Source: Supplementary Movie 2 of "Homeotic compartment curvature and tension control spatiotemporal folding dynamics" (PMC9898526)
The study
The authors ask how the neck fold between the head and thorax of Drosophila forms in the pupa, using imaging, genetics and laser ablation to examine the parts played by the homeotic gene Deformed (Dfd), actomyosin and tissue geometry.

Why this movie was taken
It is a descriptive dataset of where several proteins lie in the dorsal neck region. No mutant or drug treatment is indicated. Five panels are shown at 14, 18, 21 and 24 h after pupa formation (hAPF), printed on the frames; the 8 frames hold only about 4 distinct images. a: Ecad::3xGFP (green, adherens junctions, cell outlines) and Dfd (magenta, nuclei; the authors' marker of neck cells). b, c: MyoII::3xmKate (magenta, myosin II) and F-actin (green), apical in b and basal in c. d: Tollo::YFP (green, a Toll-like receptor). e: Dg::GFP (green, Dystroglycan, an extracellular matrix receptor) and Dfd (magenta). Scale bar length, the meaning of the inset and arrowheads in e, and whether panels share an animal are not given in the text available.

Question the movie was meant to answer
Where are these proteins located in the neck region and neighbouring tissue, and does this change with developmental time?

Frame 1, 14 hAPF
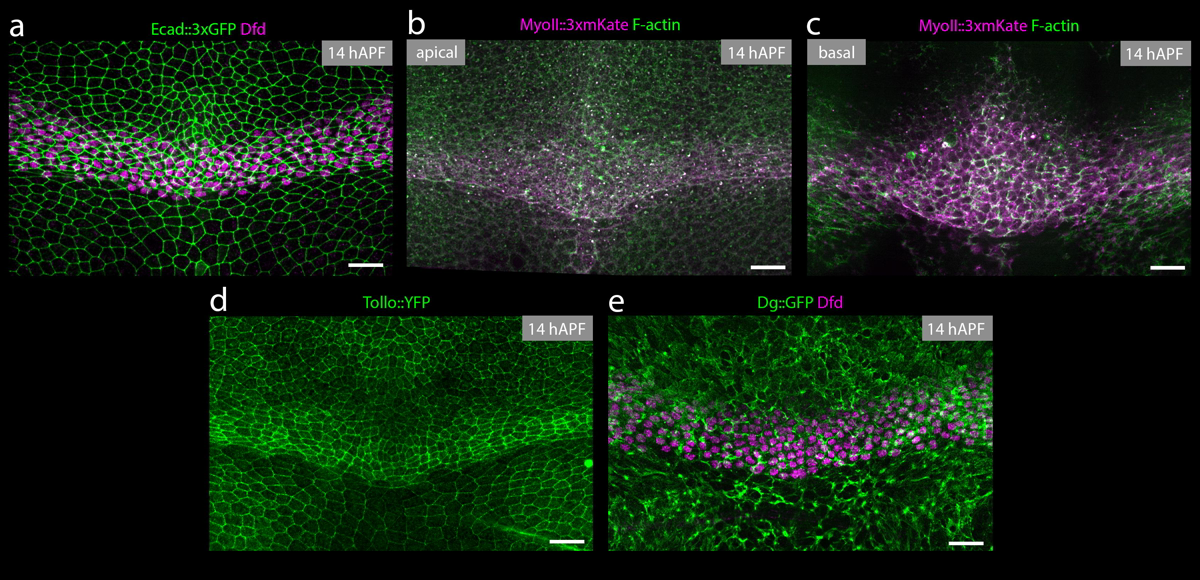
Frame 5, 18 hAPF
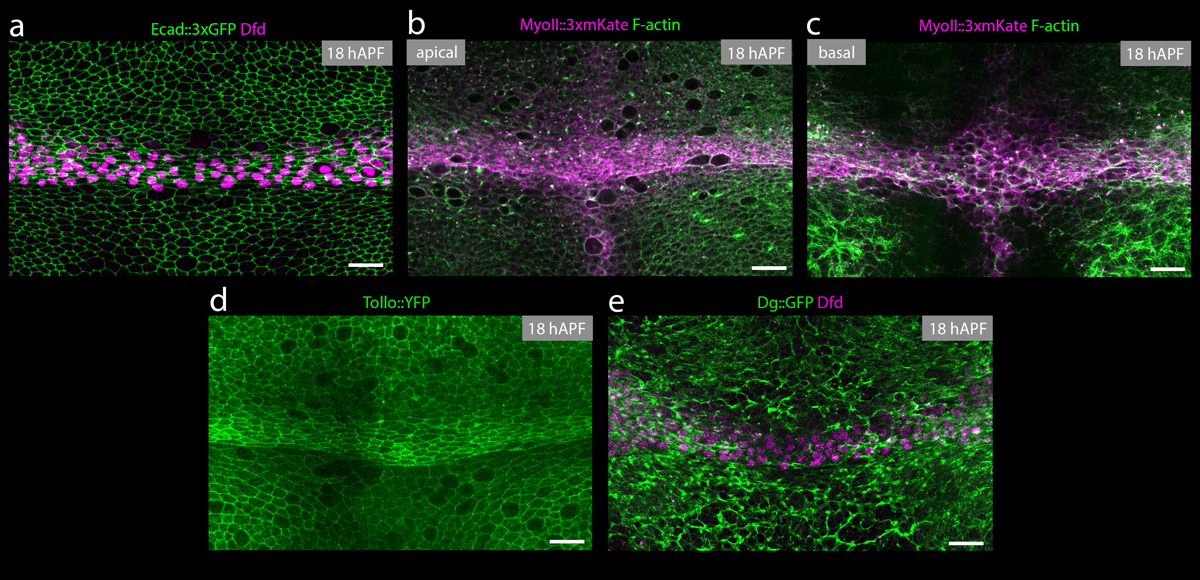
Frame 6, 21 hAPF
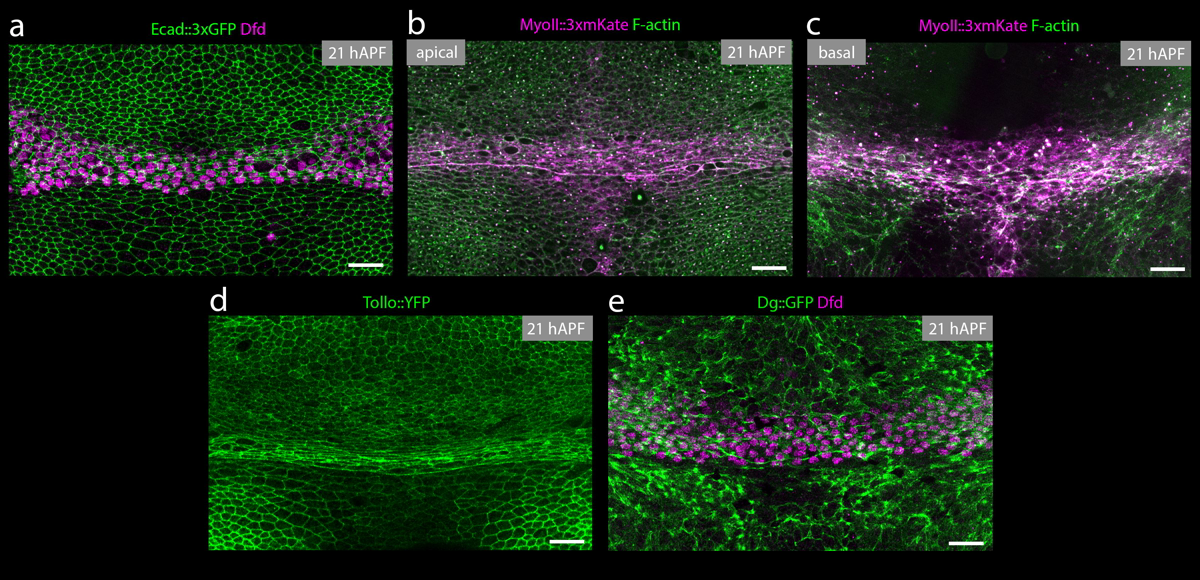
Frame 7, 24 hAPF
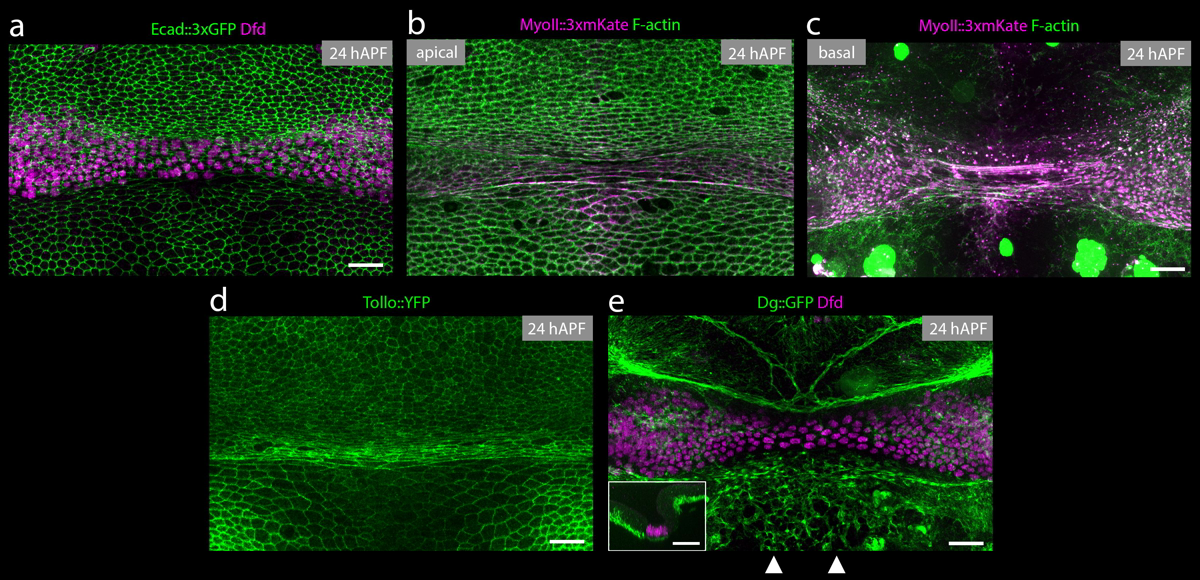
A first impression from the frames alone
Basal actomyosin organisation inverts: flanks align first, but the thick bundles end up at the midline while flanks show myosin spots. Seen: at 14-18 hAPF strands along the band lie at the flanks while midline cells keep a honeycomb. At 21 hAPF strands reach partly across the midline. At 24 hAPF thick parallel bundles occupy the midline and lateral cells show many separate myosin foci. Inference: this does not look like simple uniform maturation. Flank tension may stretch and align the midline network, which then takes over as the load-bearing segment while flank strands disassemble into foci. Alternatively, the imaging plane cuts flank cells at a different depth once the neck has folded.

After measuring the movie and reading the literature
Neck flank myosin spots: probably a depth effect
In one image per stage, basal muscle-like fibres in the folding fly neck look better aligned at the sides early and only at the middle late; the late loss at the sides is more likely a viewing-depth effect than fibre breakdown, because laser cuts in the paper find similar basal tension in both places, but this was not tested directly.

What could not be tested comes first: whether the 24 h flank image really shows the basal surface. That needs the original z-stack. The explanation below is therefore inferred.

The neck of the fly pupa folds inward between 14 and 24 h after pupa formation. On its basal side actin and myosin fibres run left to right. The first reader saw these fibres ordered first at the flanks and later only at the midline, with myosin spots at the flanks, and proposed that flank strands fall apart while the midline takes the load.

The picture is as described, in one image per stage. Flanks are better aligned than the midline in 18 of 18 measurement settings at 14 h and again at 18 h, and worse in 18 of 18 at 24 h. In tiles, myosin coherence at 24 h is 0.54 at the midline and 0.14 at the flanks, noise being about 0.1. The early difference is only about one tile SD, and whether the midline has caught up at 21 h depends on scale. At 24 h aligned strands persist along the posterior edge of both flanks.

The load hand-over is not supported. Basal recoil after cutting is similar at the midline (127 pupae) and about 100 um lateral (45 pupae), and nearly the same at 24 h; around 19-20 h the flank is weaker, in one uncorrected window. Dismantled flanks should have lost recoil.

Geometry could explain the late change. In one traced pupa the apical fold front at 24 h lies about 20 um deeper at 96 um from the midline than at its apex and leaves the stack there; two control genotypes look alike. The basal panel reaches about 115 um each side, and its projection depends on a coarse apical map.

Several results go against this. The map is meant to follow the surface, and the apical flank at 24 h is still aligned (0.54). Live traces put the flank already well below the midline by 20-22 h, yet the 21 h basal flank still shows strands (0.36). The spots are smaller and denser than Dfd nuclei, so they are not identified. A real rearrangement without loss of tension therefore keeps about 22%; I put a depth effect at 65%, lowered from 80%.

The paper's legend already reports rising anisotropy, marked medially by 21 h. What is left as new is a possible side-to-middle order of alignment, from one image per stage. Fig. 3f and Supplementary Fig. 4 were not opened.

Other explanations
A. Flank strands disassemble and the midline takes over load (first reader), 8%. For: coherence inverts (1 of 1 images at 24 h). Against: lateral recoil equals medial at 24 h; near 19-20 h lateral is lower (p<0.05, one window, uncorrected), opposite to flank tension leading; margins stay aligned in 2 of 2 flanks. Test needed (tracking or cutting flanks while imaging basal fibres) not available.
B. Real basal rearrangement at the flank without loss of tension: fibres confined to the margins, spots inside, 22%. For: margin against interior coherence; 21 h flank still aligned despite its depth; recoil does not exclude it. Against: geometry could give the same image; one animal.
C. Animal or display difference between stages as sole cause, 5%. For: one image per stage, contrast-enhanced. Against: both channels and both flanks agree at 24 h.
D. Separate question: flank-first alignment at 14-18 h as a real gradient, about 55%. For: 36 of 36 settings. Against: one image per stage, difference about one tile SD, and basal recoil similar in both places at 14-18 h.

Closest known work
PMC9898526 (source; the only paper opened): same data; reports rising medial-lateral anisotropy and similar medial and lateral tension. Left as new: only the comparison of fibre alignment between flank and midline by stage. From listings only, not opened: PMC7174421 and PMC7961075 (supracellular basal actin in the egg chamber; different tissue) and PMC6218478 (basal and lateral tension in wing disc folds). Four searches listed no other paper on neck basal actomyosin.

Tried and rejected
One blob per nucleus: rejected as exact match, blobs smaller and about 1.7 times denser; this also weakens the cell-body-section reading. Nearest-neighbour spacing of spots was uninformative, spacing was similar at all stages. Minimal-cost tracing into the flanks: left follows the margin, right fails. Step-edge origin of margin coherence: survives high-pass filtering, but a margin cable and fold edge cannot be fully separated. First colour-mask trace of the 24 h fold line was contaminated and redone; the 20 and 22 h traces come from the first, uncleaned mask.

